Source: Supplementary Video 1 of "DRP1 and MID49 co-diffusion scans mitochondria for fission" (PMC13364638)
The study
The authors use live-cell super-resolution imaging, particle tracking and simulations to study DRP1, a large GTPase needed for mitochondrial division, and its adaptor proteins in cultured human cells.

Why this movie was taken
It is part of the basic description of DRP1 in untreated cells at steady state. U2OS cells carry mEGFP at the endogenous DRP1 locus (some untagged DRP1 may remain). Colours are assigned: mEGFP–DRP1 is shown in magenta, mitochondria labelled with MitoTracker in green. Imaging is two-dimensional structured illumination microscopy (SIM) in a single z-plane, one frame every 112 ms for about 30 s. There is one panel; the view is enlarged during the movie, so the printed scale bar is 5 µm in the first frame and 1 µm in the last. A clock at bottom right runs from 0 to 30.659 s.

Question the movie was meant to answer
Where is DRP1 relative to the mitochondria, and how, if at all, does its position change over time?

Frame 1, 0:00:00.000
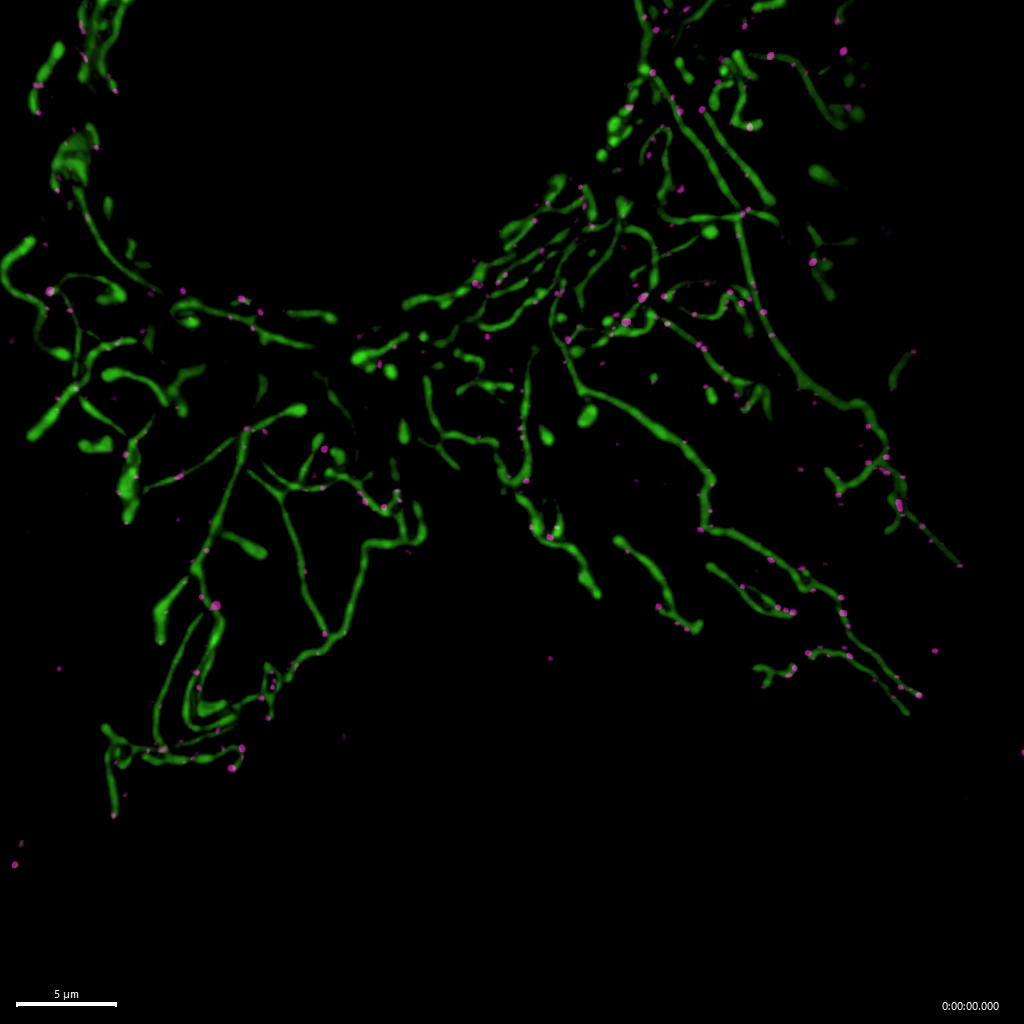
This untreated U2OS cell is keeping an extended mitochondrial network while holding much of its visible DRP1 as small, discrete assemblies on that network. The mitochondria run as long, partly branched tubules from around a dark region, probably the nucleus, toward the periphery, with shorter pieces among them, some perhaps just tubules leaving the single focal plane.

From other work, DRP1 cycles between cytosolic dimers and tetramers and oligomers on the outer membrane, recruited by adaptors such as MFF and MiD49/51. Where an oligomer matures into a ring, often at ER- and actin-marked sites, GTP hydrolysis tightens it and helps cut the tubule. Many assemblies never lead to division.

Here most mEGFP–DRP1 puncta lie on or against mitochondria, along tubule sides, at tips and near branch points, and most sit where the tubule shows no obvious narrowing. Marking a site with DRP1 is therefore not the same as dividing there. A minority lie apart from any labelled mitochondrion; these could be cytosolic oligomers, DRP1 on other organelles such as peroxisomes, or DRP1 on mitochondria out of plane. Dispersed dimers would be too faint to register.

One frame cannot tell anchored assemblies from mobile ones. Imaging every 112 ms will test whether puncta stay put, slide along the membrane, or exchange with the cytosol.

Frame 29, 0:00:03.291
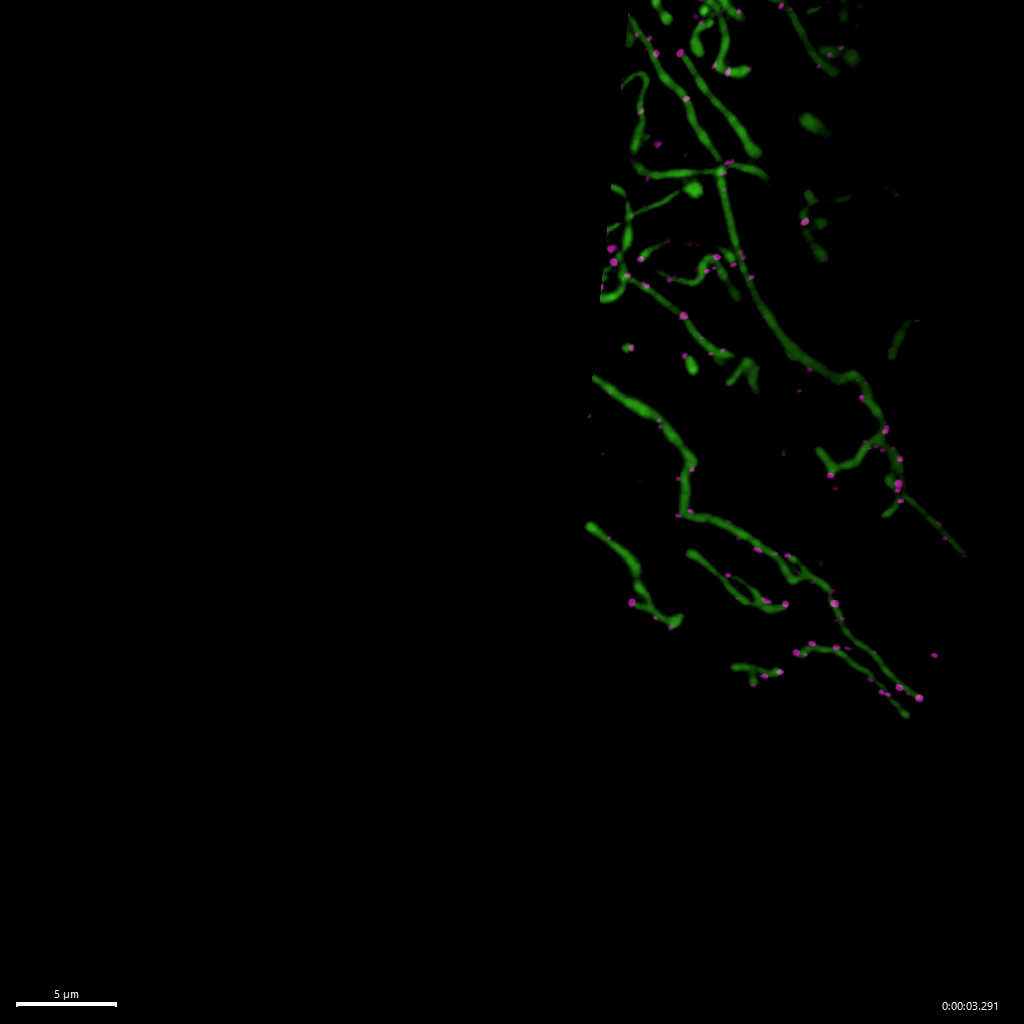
Most DRP1 assemblies are staying with their mitochondria over these three seconds, while the network itself barely remodels; about two-thirds of the initial sites still have a punctum within 0.3 µm. Puncta at the tip of the most distal tubule, in the bright group beside a peripheral branch point and along the straight tubules can be recognised again. This persistence suggests membrane-bound oligomers, probably held by adaptors. The missing part of the cell is the movie's change of view, not mitochondrial loss.

Bound does not mean fixed. Near the free end of a distal forked mitochondrion, two of three neighbouring puncta close up into one elongated body within about 2 s, by merging or by coming too close to resolve. In the crowded region nearer the nucleus, one bright site gives way to two adjacent puncta. That could be an assembly separating, a second one arriving, or a neighbour coming into focus.

One punctum off the mitochondria, near the distal tip, dims, recovers and shifts about 0.3 µm in the first 1.5 s, then holds. A freely diffusing oligomer should have wandered farther, so it is probably attached to another organelle or an unseen mitochondrion. Fainter spots come and go. I see no clear division.

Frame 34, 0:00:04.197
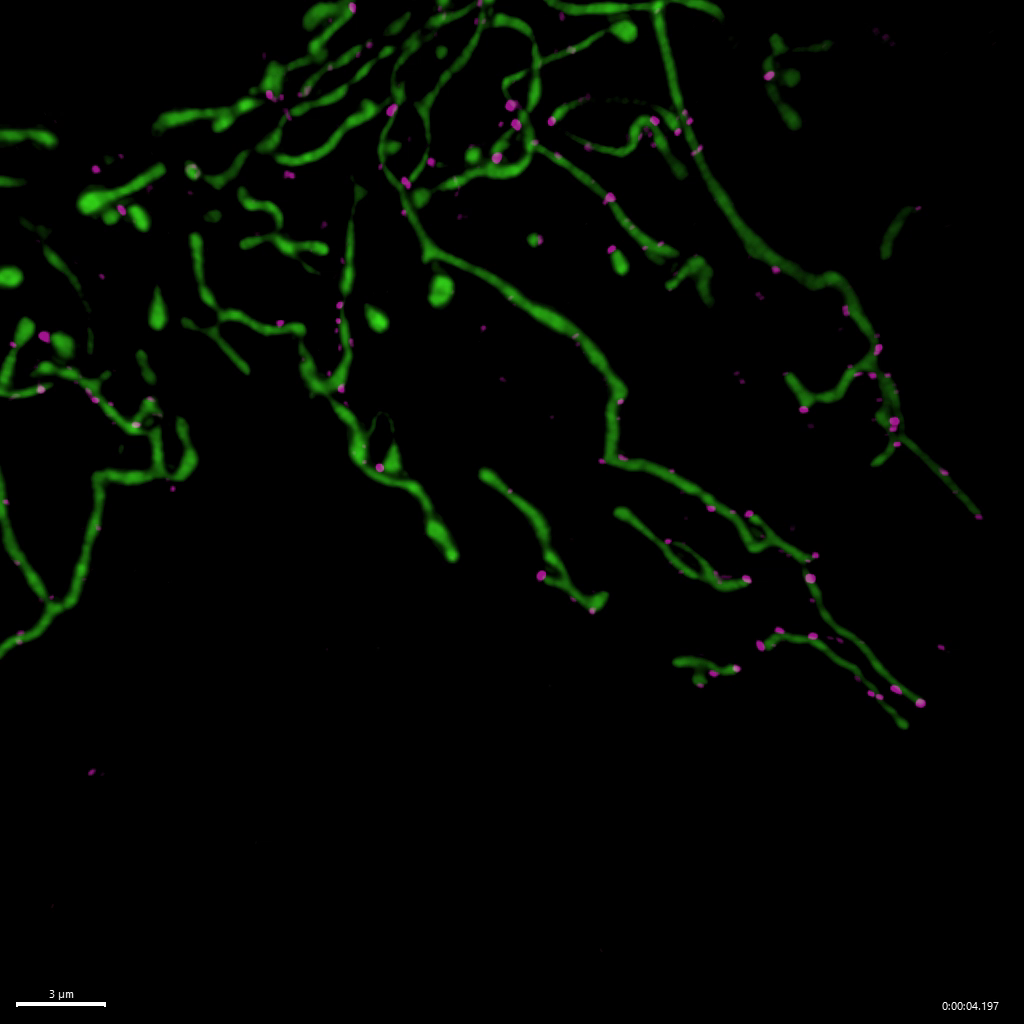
DRP1 assemblies stay largely tethered through this 0.9 s, both on the mitochondria and off them. The distal tip punctum and the branch-point group keep their places, and the two adjacent puncta nearer the nucleus remain separate, so that pair is not a momentary focus effect.

The off-mitochondrial punctum near the distal tip also holds its position. So do several faint spots in the open cytoplasm, which qualifies my earlier remark that faint spots come and go. These are probably attached to other organelles or unseen mitochondria, as free oligomers should drift noticeably in this time.

Local change continues on the membrane: on the thin peripheral tubule, two close puncta are now one clear spot, by merging, moving or dimming. At a kink in a long distal tubule, a second spot brightens beside a persistent DRP1 punctum, where the mitochondrial signal looks thin or interrupted. This is a candidate constriction, but a dip out of focus would look similar, so division is not established.

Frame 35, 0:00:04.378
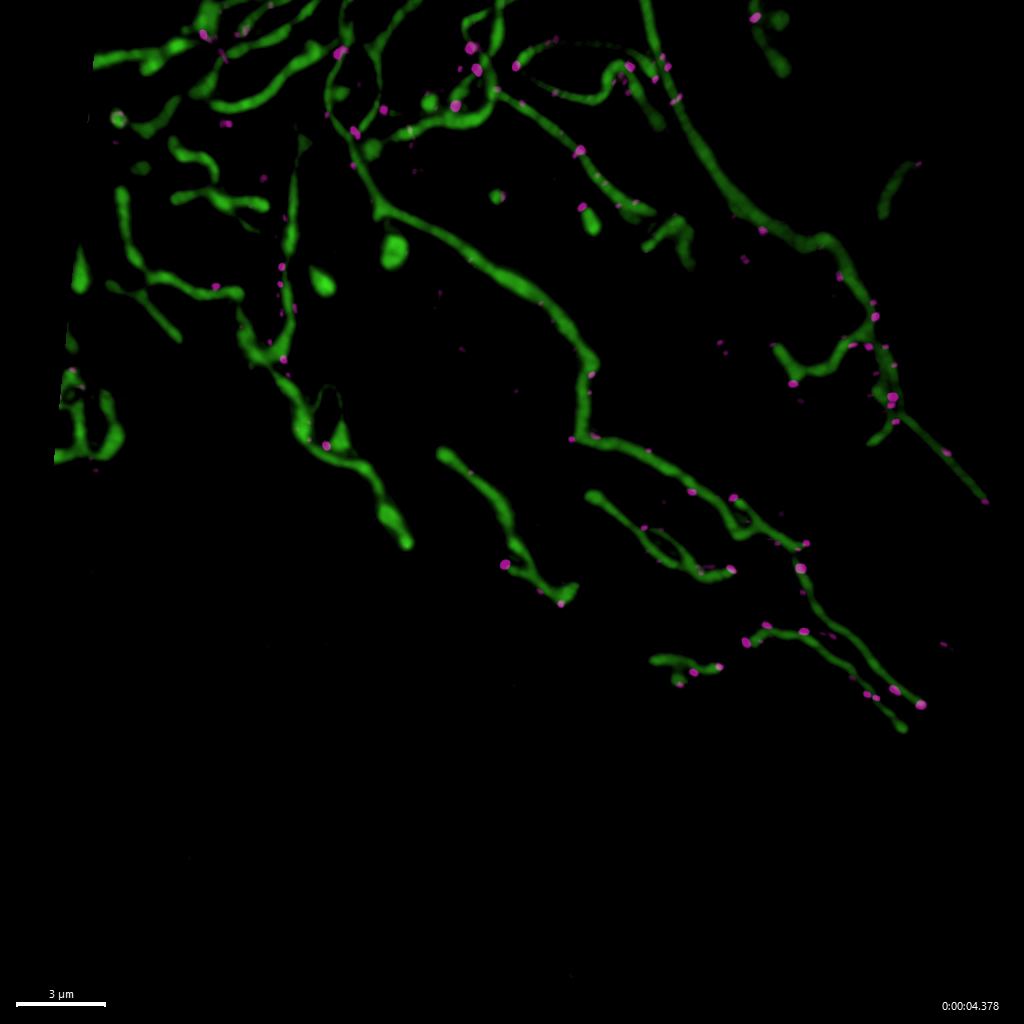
The DRP1 assemblies and mitochondria are essentially unchanged over these 0.18 s. The apparent shift of the whole network, and the loss of its near side, come from the moving view. The row of puncta along the thin upright tubule, the peripheral branch-point group and the tip punctum all keep their places relative to the mitochondria.

The short interval does say something about the faint puncta in open cytoplasm, several of which keep the same arrangement. An oligomer diffusing freely at about 1 µm²/s, an assumed rate, would typically move close to 1 µm in this time. These puncta are therefore probably attached to something or in much slower-moving complexes. A few faint spots beside a curled tubule look clearer now, but that is within flicker and is not evidence of recruitment.

At the candidate constriction on the long distal tubule, both DRP1 spots and the weak mitochondrial signal between them persist, with no visible progress toward division.

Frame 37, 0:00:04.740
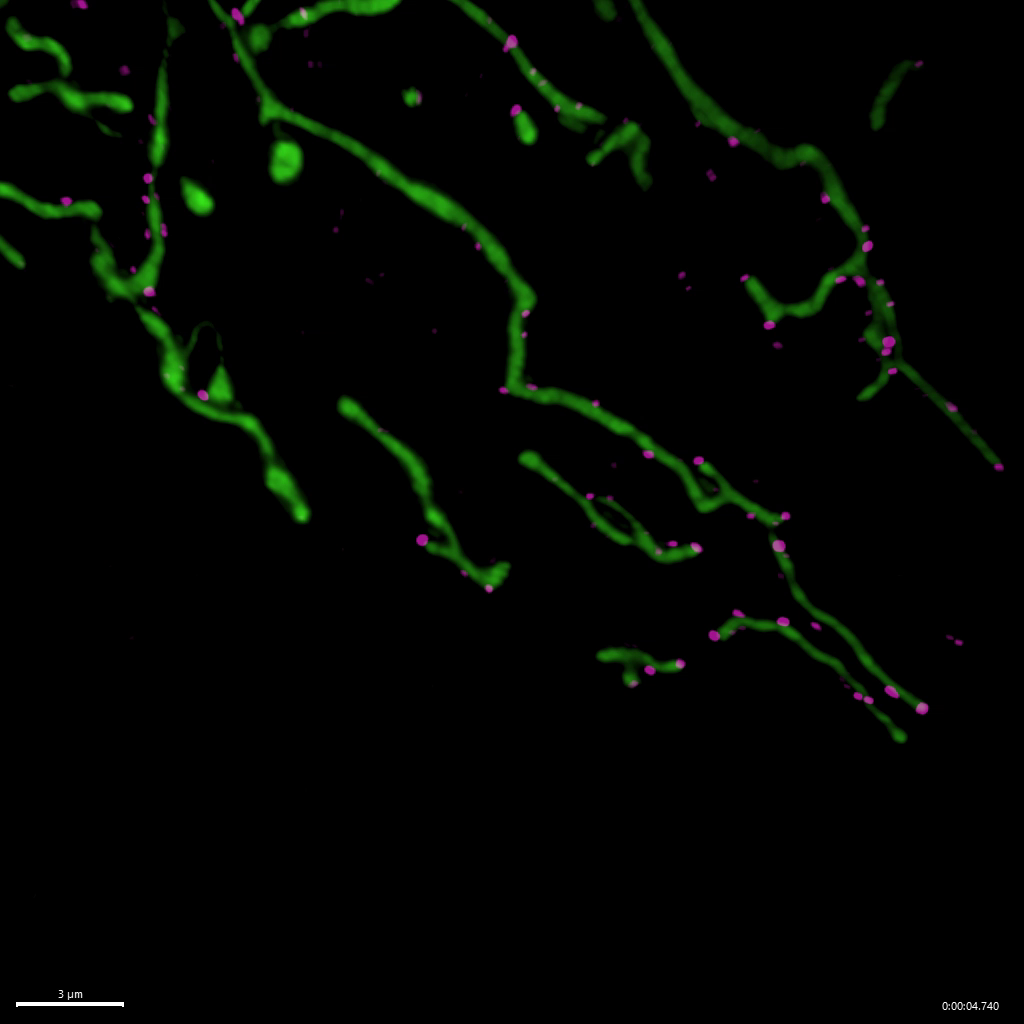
DRP1 assemblies remain anchored over these 0.36 s while varying locally, with most puncta keeping their places along the tubules, at tips and at the peripheral branch point. The network has not changed shape; the view is still enlarging.

The clearest change is beside the curved side branch of the outer tubule. A DRP1 punctum just off its bend, dim at the start of this interval, more than doubles in brightness without moving, and DRP1 at that branch's free end becomes more distinct. This punctum was already there in the earliest frames, so its site has been held and only its signal has dipped and recovered, as if the complex regained subunits or came back into focus.

Near the distal tip, the off-mitochondrial DRP1 signal shifts toward the outer of two close spots about 0.3 µm apart. That suits flicker or short-range movement of a tethered complex better than free diffusion.

At the candidate constriction, both DRP1 spots and the weak mitochondrial signal persist, so division is still not established. A faint DRP1 spot begins to brighten just outward of the large assembly while one about 0.5 µm farther along weakens.

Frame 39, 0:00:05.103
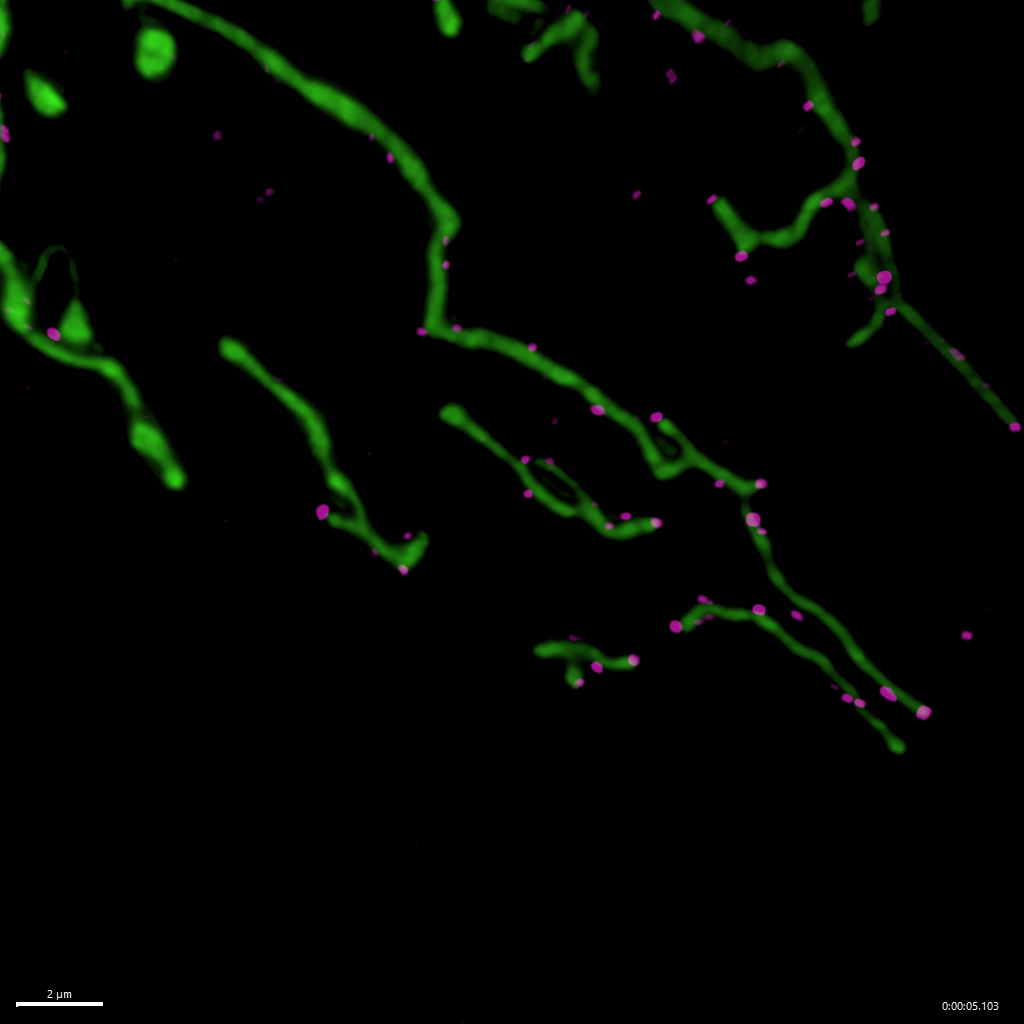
DRP1 keeps most of its larger assemblies anchored while fainter ones turn over around them within a few tenths of a second. The punctum off the bend of the curved side branch keeps brightening and keeps its offset of about 0.5 µm from the neighbouring DRP1 spot on the mitochondrion, so it is probably tethered.

A new spot appears inside the hooked end of the rodlike forked mitochondrion and is still there 0.18 s later, while a long-standing punctum partway along the same mitochondrion fades to background.

At the candidate constriction, the faint spot just outward of the large punctum strengthens into a clear one as the spot about 0.5 µm farther along that tubule disappears. The two were visible together while one gained and the other lost signal, so a single oligomer sliding between them is unlikely; subunit exchange, or unrelated growth and loss, fits better. The constriction still has a weak mitochondrial connection, so division is not established.

Near the distal tip, the off-mitochondrial pair is now a single spot at the outer site, which suits dimming or merging.

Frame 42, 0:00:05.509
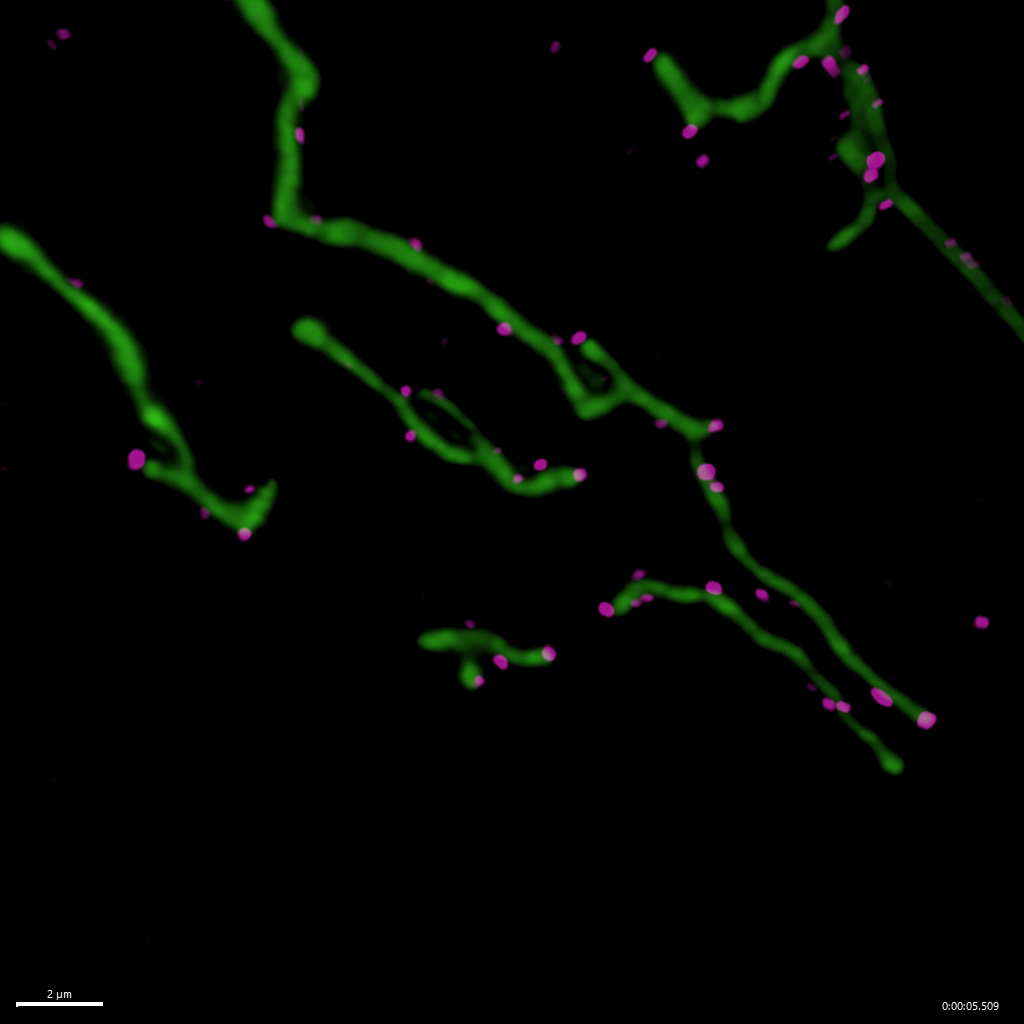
DRP1 continues to turn over locally around stable assemblies. On the rodlike mitochondrion with the hooked end, a barely detectable signal partway along the tubule becomes a clear punctum within a single 0.11 s frame and stays. It lies within about 0.2 µm of a punctum that had faded there half a second earlier, so this part of the membrane may hold DRP1 repeatedly, though one complex passing out of and back into focus would look the same.

New faint spots also appear close to established ones, beside the small branch of the long tubule and on the thin, straight peripheral tubule. On the upright stretch of the long tubule, by contrast, the fainter of two DRP1 spots disappears between consecutive frames while its neighbour keeps its place and looks brighter. Its oligomer may have dissociated or jumped about 0.5 µm to merge.

At the candidate constriction, the small outer spot holds about 0.3 µm from the large assembly and stays bright. The tubule remains connected. Off the mitochondria, the puncta near the distal tip and the curved branch also hold position, supporting tethering.

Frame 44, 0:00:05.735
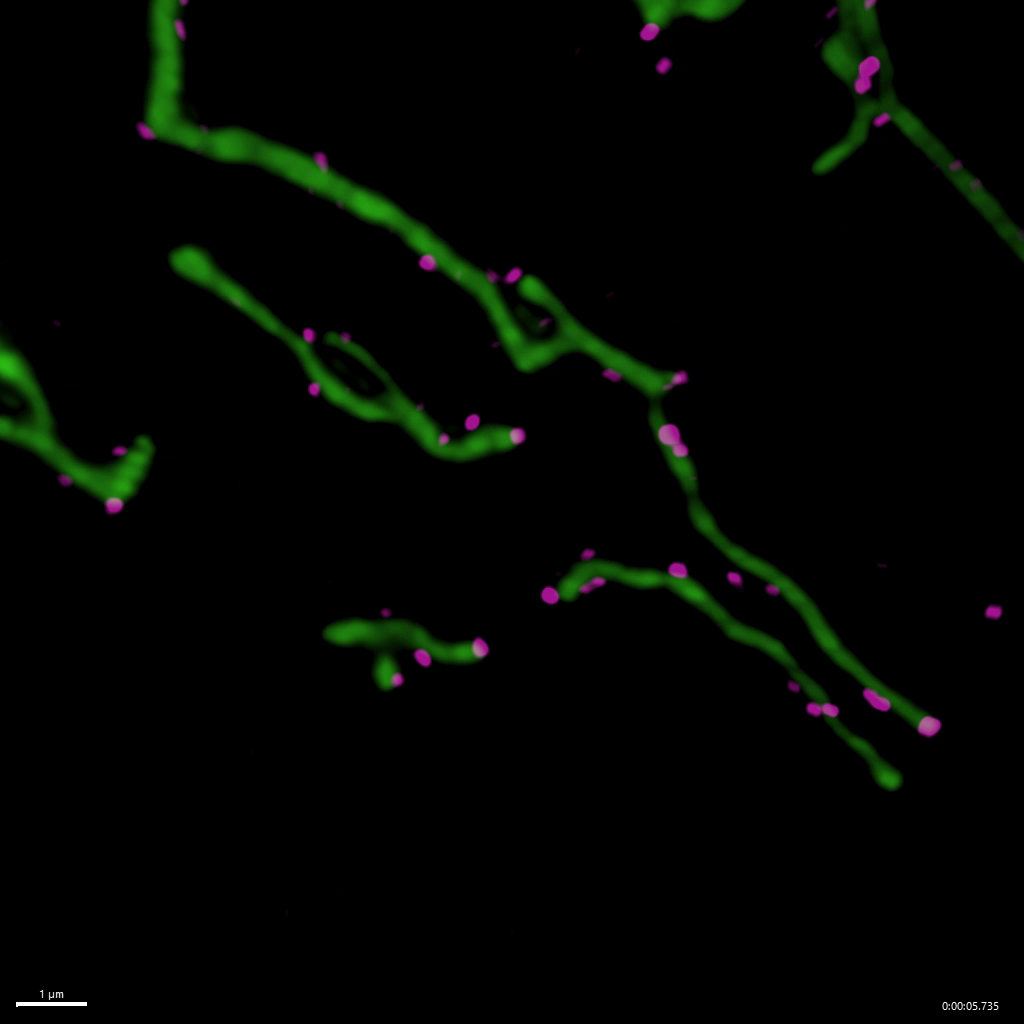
DRP1 assemblies are changing how much protein they hold without leaving their places, with gains and losses at neighbouring sites over only 0.23 s. Beside the outermost long tubule, a faint spot strengthens in two successive frames while keeping its distance from a brighter, stable punctum, which suits subunit addition in place better than sliding. The small spot inside the loop of the long tubule also becomes clearer.

The opposite happens at the sharp bend of that tubule. The fainter of two DRP1 spots fades almost to background while its partner persists, and spots on the thin, straight peripheral tubule dim too. Simultaneous gain and loss argue against uniform bleaching or one common focus shift, although local focus changes remain possible.

At the candidate constriction, the large assembly and its outer neighbour now look joined, but they lie near the resolution limit, so merging is unproven. The tubule stays continuous, and the off-mitochondrial punctum near the distal tip still holds position.

